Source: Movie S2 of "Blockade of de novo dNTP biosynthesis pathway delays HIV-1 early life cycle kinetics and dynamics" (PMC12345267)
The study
The authors use inhibitors of ribonucleotide reductase, the key enzyme of de novo dNTP synthesis, to lower dNTP pools in cultured cells, and examine reverse transcription and capsid uncoating of HIV-1.

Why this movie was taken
It is the hydroxyurea (HU) condition of a live capsid integrity assay; the figure panel citing it gives 1,000 µM HU. CHOpgsA-745 cells were synchronously infected with VSV-G pseudotyped, dual-labelled HIV-1. iGFP (green) is a fluid-phase marker, partly inside the viral core and partly in the fluid around it; its loss reports release of contents. mRuby3-Integrase (red) marks the viral complex. Blue is the NucSpot650 nuclear dye. Widefield images, deconvolved and z-projected, were taken every 3 min for about 2 h; the printed clock runs 0:00 to 122:01 (apparently min:s). Layout: top left, graph of the particle's mean green and red intensities over time; bottom left, iGFP and mRuby3-IN crops (scale bars 2 µm); right, merge (scale bar 5 µm).

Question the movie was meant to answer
In HU-treated cells, does the green signal of a single particle change relative to its red signal, and if so when and how much?

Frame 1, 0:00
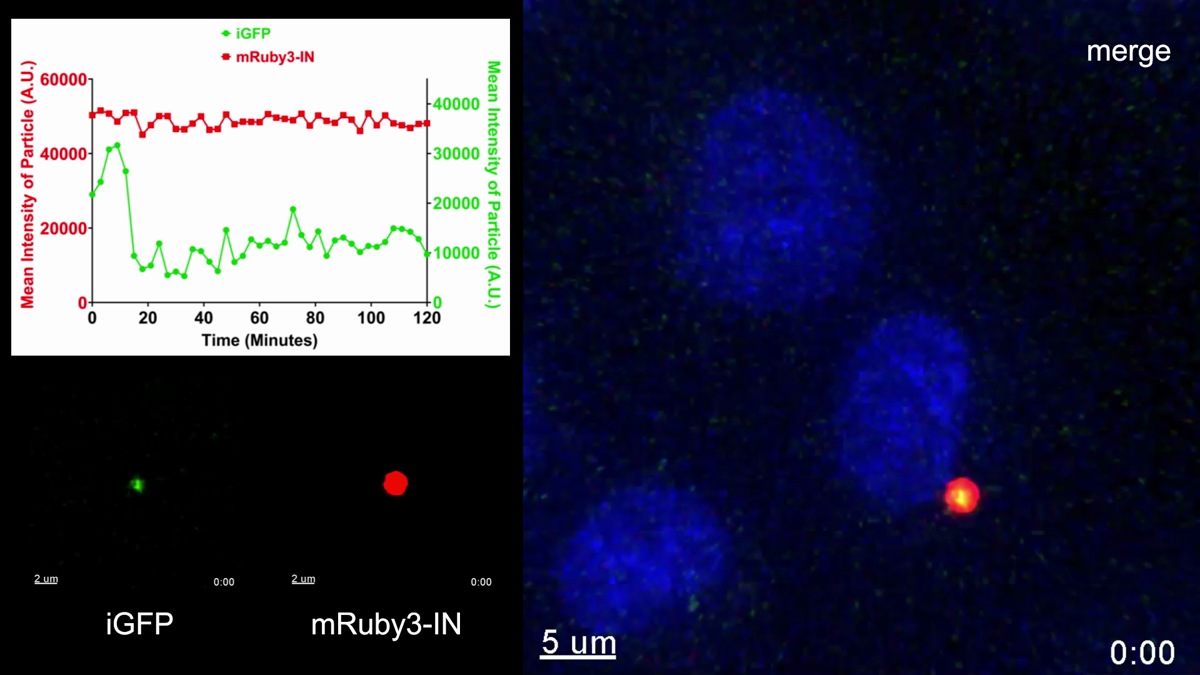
An HIV-1 complex, tracked here as one particle, sits beside the nucleus of a CHO cell and still holds both labels: a compact iGFP signal lies within the mRuby3-IN spot, reading about 22,000 and 50,000 units on the graph. Fluid-phase content is therefore still with the integrase-marked complex. The projection places it just outside the nuclear edge but cannot show its depth. Its mRuby3-IN spot is about 2.4 µm wide, against a virion of roughly 100 nm and spots of about 1.3 µm or less in the companion movies, so it may be unusually bright or contain several virions.

From other work, VSV-G carries virions into endosomes, where acidification triggers fusion and delivers the core to the cytoplasm. Fusion releases the iGFP outside the capsid. A trapped fraction is thought to escape only when the capsid loses integrity (PMC10832047), although one study found little trapping and blamed leftover signal on incompletely cleaved Gag-iGFP (PMC3739801). pgsA-745 cells lack glycosaminoglycans, which probably limits nonspecific attachment.

Inside the core, reverse transcriptase needs dNTPs, thought to enter through capsid pores, and growing DNA is thought to strain the shell (PMC8466977). Hydroxyurea inactivates ribonucleotide reductase, so the test is whether scarce dNTPs alter content release.

This frame alone cannot say whether the particle has fused. The graph already plots the whole run, including an early iGFP fall with mean mRuby3-IN steady; whether that marks fusion or capsid opening is still to be judged, since endosomal acidity also dims GFP.

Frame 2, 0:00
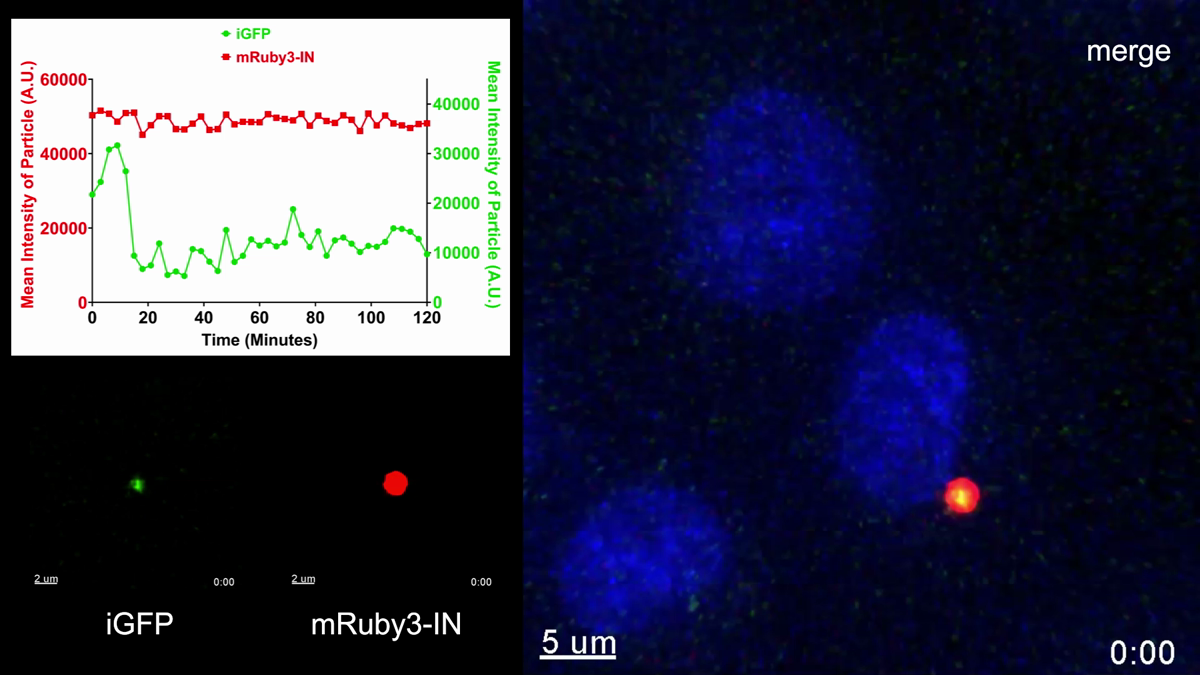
The viral particle has not changed: the clock still reads 0:00, so this is the same time point, with iGFP held inside the mRuby3-IN complex at the nuclear edge. No biological time has passed, so the match says nothing about how stable the capsid is. It only fixes the starting state against which later content loss can be judged.

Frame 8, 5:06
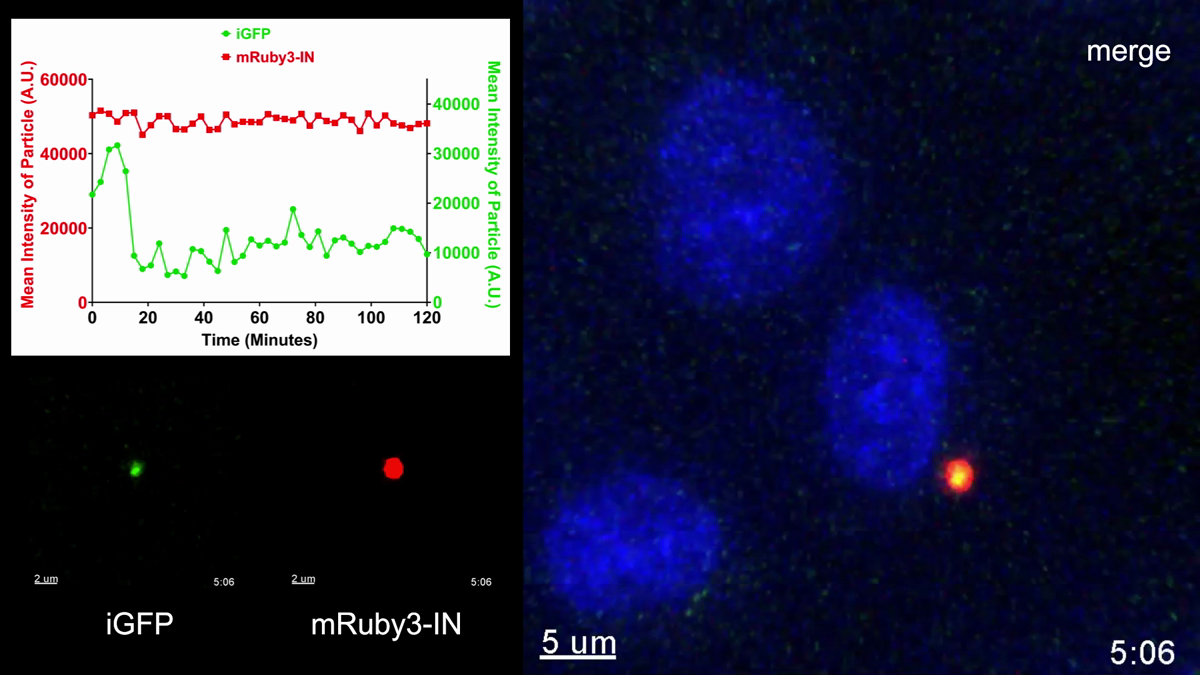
The particle still holds its iGFP about five minutes in, so neither fusion with full loss of free content nor capsid opening shows yet. The iGFP focus inside the mRuby3-IN complex is about a fifth brighter than at the start. The graph also climbs, from about 22,000 to 24,000 and then 31,000 at its 3 and 6 min points, while mean mRuby3-IN stays near 50,000. Its points are spaced evenly but the clock jumps from 0:00 to 5:06, so matching points to images is uncertain by one interval.

A virion cannot make new GFP, so this gain is not added content. The mRuby3-IN spot narrows from about 2.4 to 2.1 µm at the same time, so sharper focus may contribute, and a steady mean mRuby3-IN does not rule that out. Another possibility is a rise in pH around the particle, which would brighten GFP more than mRuby3 (pKa 4.8, PMC4754705); nothing here tests that.

The complex stays beside the same nucleus, now with a narrow gap between them. The nucleus itself moved by nearly 2 µm, so the roughly 1 µm separation is not evidence of directed viral transport.

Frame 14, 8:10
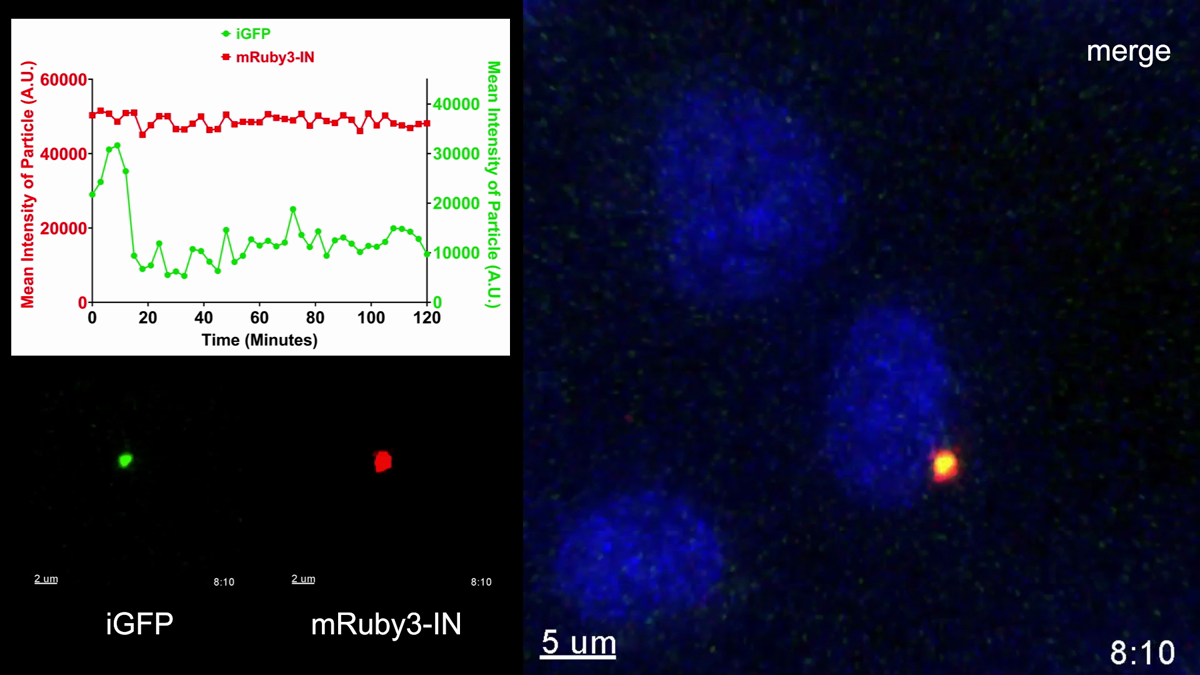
At about eight minutes the particle still keeps its iGFP with the integrase complex, so no content loss has begun. The iGFP focus is about 40% brighter than at 5:06 and 70% brighter than at the start, and it now fills most of the mRuby3-IN spot, partly because that spot has narrowed to about 2.0 µm. The graph reads about 31,000 to 32,000 at its 6 and 9 min points.

A persisting rise fits the earlier idea of recovering pH around the GFP, as might follow fusion into neutral cytoplasm, but the narrowing mRuby3-IN spot keeps improving focus in play. Even if fusion has occurred, retained iGFP would mean the capsid is still closed; the frames do not establish either step.

The particle also moved, closing the gap and now touching the nuclear edge in projection. It shifted roughly 2 µm relative to this nucleus, opposite to the nucleus's own displacement, so stage drift alone does not explain it. Probably an endosome or a free core is moving through cytoplasm; two time points cannot separate motor transport from diffusion.

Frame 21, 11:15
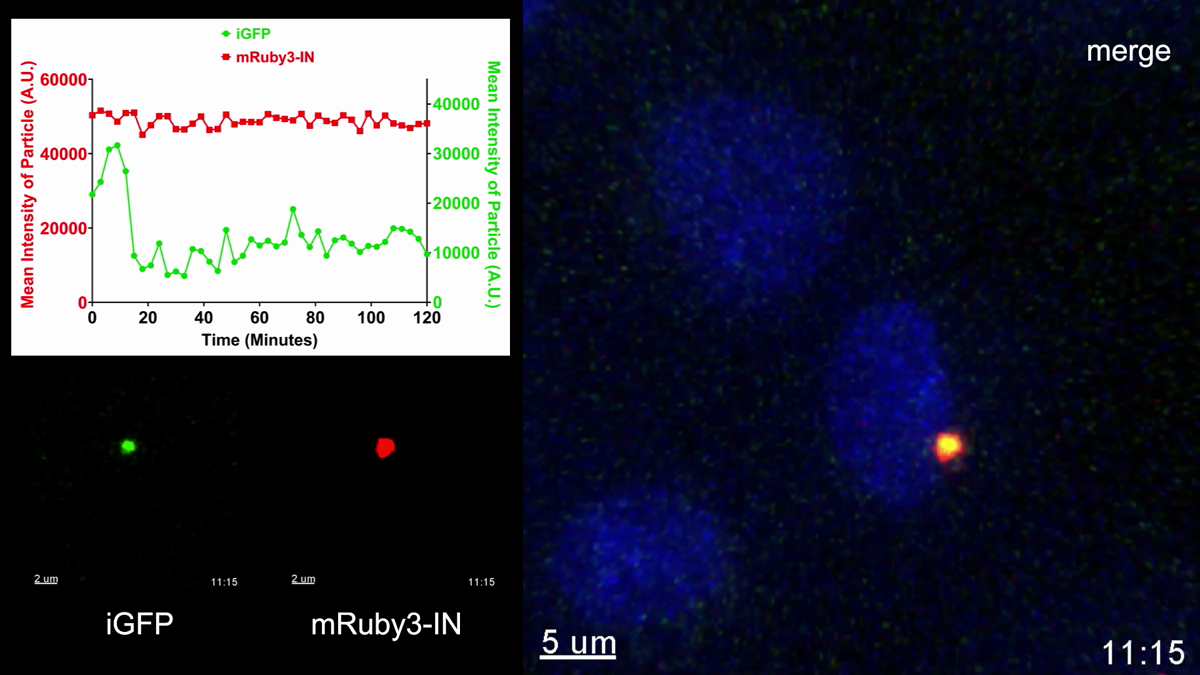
The particle still carries its full iGFP at about eleven minutes, so no content has visibly been lost. The focus within the mRuby3-IN complex is as bright and as wide as at 8:10, and the mRuby3-IN spot is also the same size. The earlier rise has therefore stopped.

The graph falls from nearly 32,000 at 9 min to about 26,500 at 12 min, but the focus at 11:15 shows no such dip. Either that point belongs to the next image, since points and clock do not line up exactly, or the dip is hidden because the brightest part of the focus is at the display limit. I would not call this a leak, fusion or capsid opening yet. The nuclei look dimmer and less textured, so focus or bleaching of the dye has probably changed their signal without visibly affecting the particle.

The complex has shifted roughly 1 µm along the nuclear edge and still touches it in projection. That suits an endosome or core held near the nucleus, but does not show docking at the envelope.

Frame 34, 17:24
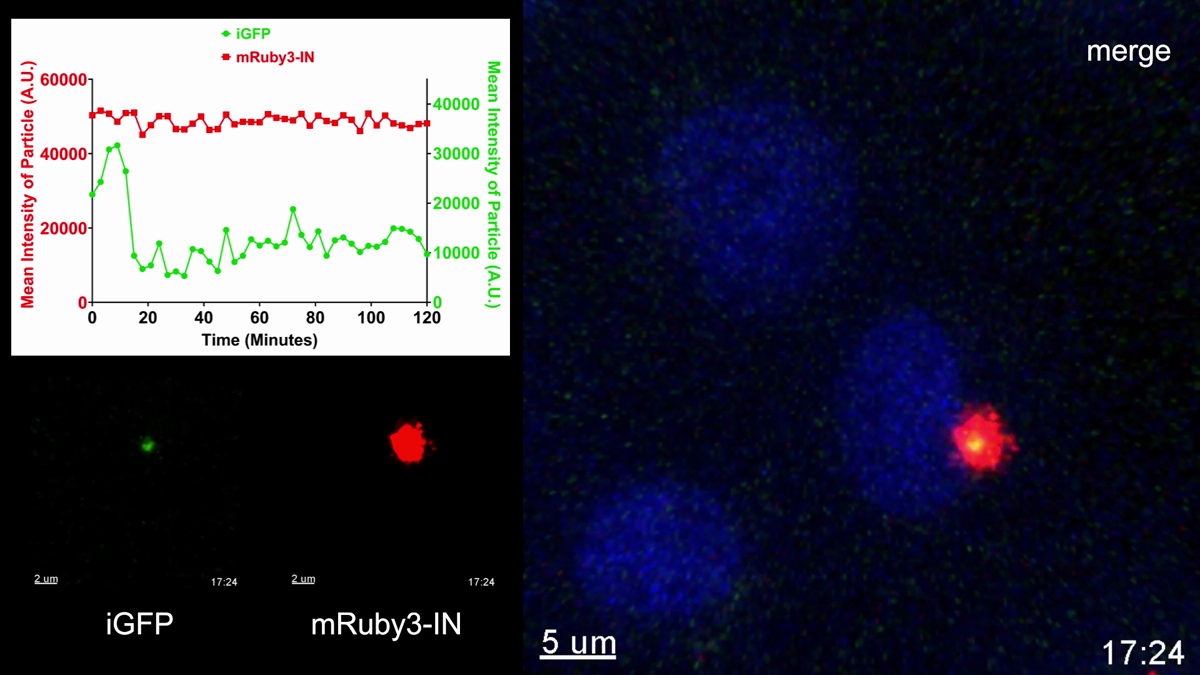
The particle loses about half of its iGFP while keeping its integrase complex, the first clear content loss in this run. The focus dims by nearly 40% between 11:15 and 14:19 and is at about half its peak by 17:24. The graph shows a steeper fall, from about 26,500 at 12 min to 9,500 and then 7,000 at 15 and 18 min, with mean mRuby3-IN near 45,000-51,000.

This pattern best fits fusion, probably from an endosome: free iGFP escapes and a fraction stays behind. That weakens the idea that the earlier rise followed fusion, since fusion would then come only now. Capsid opening after an unseen fusion, acid quenching, or several virions releasing at different times remain possible.

The mRuby3-IN spot changes at the same moment: it widens from about 1.9 to 3.2 and then 3.6 µm, and its centre shifts about 1.5 µm relative to the nucleus. The iGFP focus does not widen and the background stays the same, so general defocus or display scaling fits poorly. A virion cannot make more mRuby3; labelled material joining the complex or a saturated, spreading red signal are possible. If the graph averages iGFP over the mRuby3-IN area, that widening would exaggerate its fall. The complex stays beside the nucleus.

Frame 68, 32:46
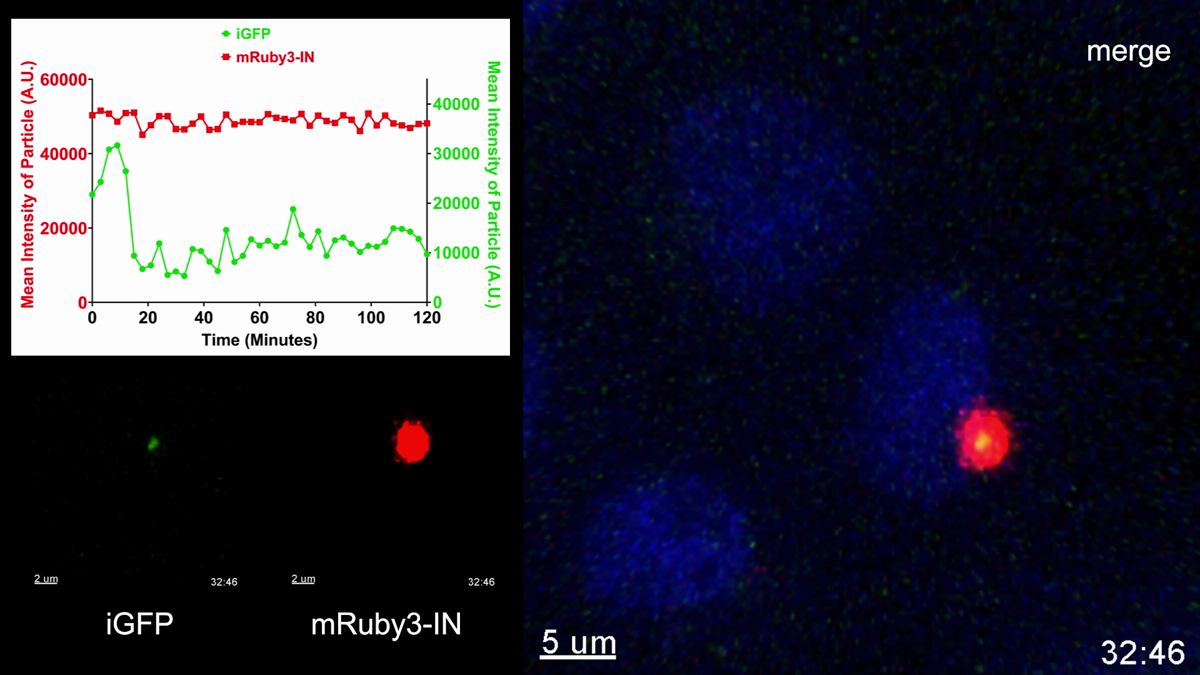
The particle keeps losing iGFP for another several minutes and then settles into a low state. After a brief brightening at 20:28, the focus falls from about half its peak at 17:24 to about a third by 29:42 and stays there at 32:46. The overall loss therefore takes roughly 15 to 18 minutes in the frames, not one clean step. The graph hovers around 5,500 to 7,500 apart from one point near 12,000, while mean mRuby3-IN holds at about 46,000 to 50,000.

A stable, localised remainder favours fusion followed by a core that still traps some iGFP. The drawn-out fall also fits a cluster of virions releasing one after another, or bleaching on top of one release. Incompletely cleaved Gag-iGFP can likewise leave a remainder after fusion (PMC3739801), and residual background could contribute. Hydroxyurea's effect cannot be judged from this particle alone.

The complex remains at the edge of the same nucleus as that nucleus shifts and tilts, so their changing overlap does not show nuclear entry. Its mRuby3-IN spot stays broad, reaching about 4.0 µm at 29:42 and 3.7 µm at 32:46, roughly twice its width before the loss, so the widening was not a passing flicker.

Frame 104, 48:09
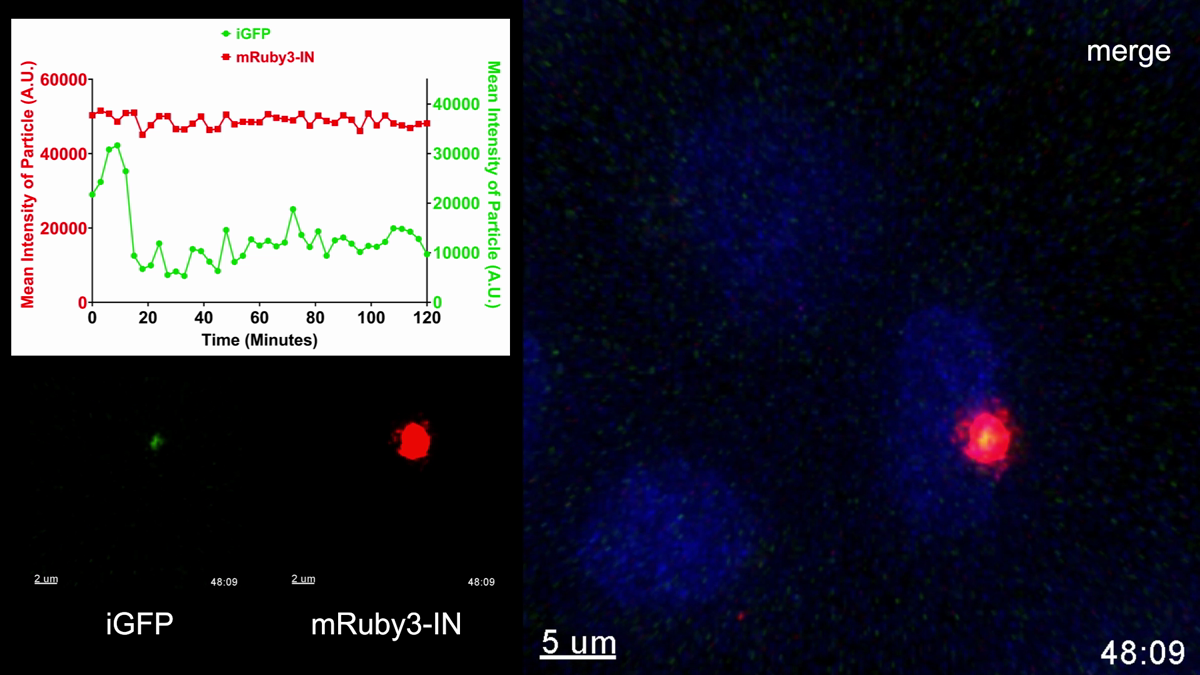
The complex still keeps its remaining iGFP half an hour after the main loss, and no second release step follows. A small iGFP focus persists inside the integrase complex in every time point, and its total varies by only about 5% from 32:46 to 48:09. On the graph iGFP wavers from about 5,300 near 33 min to 10,000-11,000, back to about 6,300 near 45 min, then up to about 14,700 near 48 min, while mRuby3-IN stays at roughly 46,000-50,000.

The particle cannot refill with GFP, and the focus itself shows none of these swings, so they are probably measurement variation on a weak signal. A full capsid opening should instead leave a lasting drop. The lack of one supports an intact or slowly leaking capsid, although a dim constant background could hide a small loss.

The nucleus has lengthened and slid more than a micrometre across a nearly stationary complex, so the complex now overlaps it. This is nuclear movement rather than demonstrated viral import, and the projection cannot show depth.

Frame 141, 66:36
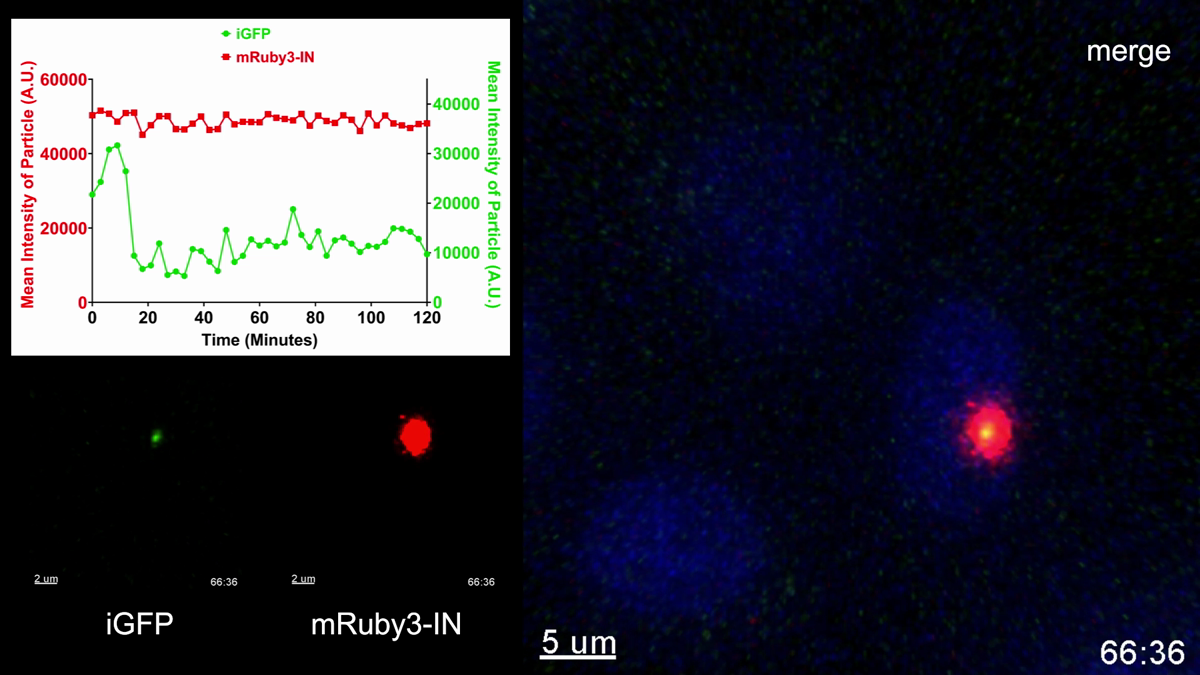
The complex keeps its remaining iGFP for another eighteen minutes, with no second release step, so the capsid most likely still holds trapped content about 50 minutes after the main loss. A compact iGFP focus stays inside the integrase complex throughout. On the graph it falls to about 8,000 near 51 min, then settles at roughly 11,500-13,000 from 57 min, while mRuby3-IN stays near 48,000-50,500.

This graph level is above the 5,500-7,500 seen just after the loss, but the focus shows no matching gain: at 66:36 its total is only about a fifth above that at 32:46, within its usual fluctuation. Over the same time the mRuby3-IN spot shrinks from about 3.7 to 3.4 µm, so a mean taken over that area would rise without any new or brighter GFP. The rise is therefore not evidence for recovering pH. The steady focus argues against a marked leak.

Retained content fits reverse transcription being too limited by scarce dNTPs to rupture the shell, but this particle alone cannot show that. The nucleus slides by nearly another micrometre while the complex moves about half as far, so its increasing overlap comes mainly from the nucleus; the projection cannot say whether the complex is inside, above or below it.

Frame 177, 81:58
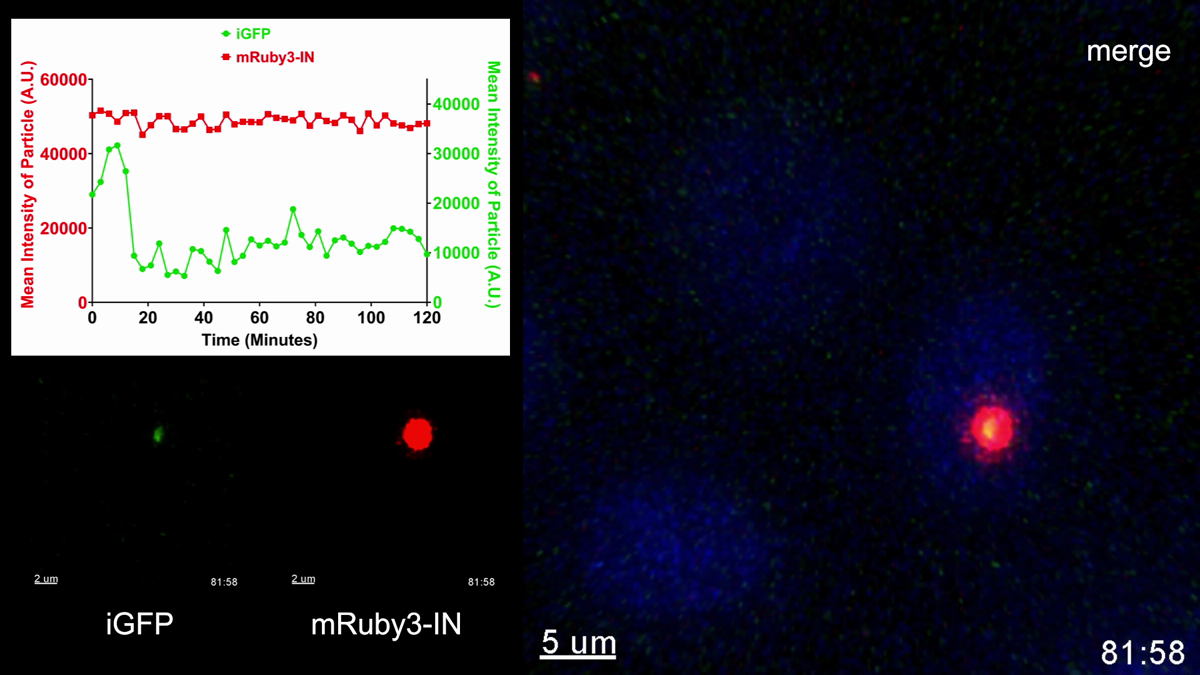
The complex still keeps its remaining iGFP about 68 minutes after the main loss, with no second release step, so the capsid probably stays closed enough to trap protein. A small iGFP focus persists within the integrase complex. The graph jumps from about 12,000 to nearly 19,000 near 72 min, is back at about 11,000 near 78 min and reads about 14,000 near 81 min, while mRuby3-IN stays at roughly 47,500-50,500.

No refilling could produce that spike, and the focus does not brighten at 72:45 or 75:49, so it is fluctuation in the measurement rather than in the particle. The focus is about 15% dimmer at 81:58 than at 66:36, with the same width, while the graph reads slightly higher; neither should be over-read as a leak or gain.

The nucleus shifts by about 1.5 µm while the complex moves much less, which brings the complex about 2 µm inside the nuclear outline. This again reflects nuclear movement, not demonstrated import. Prolonged retention remains compatible with dNTP-starved reverse transcription, but untreated particles are needed to test that.

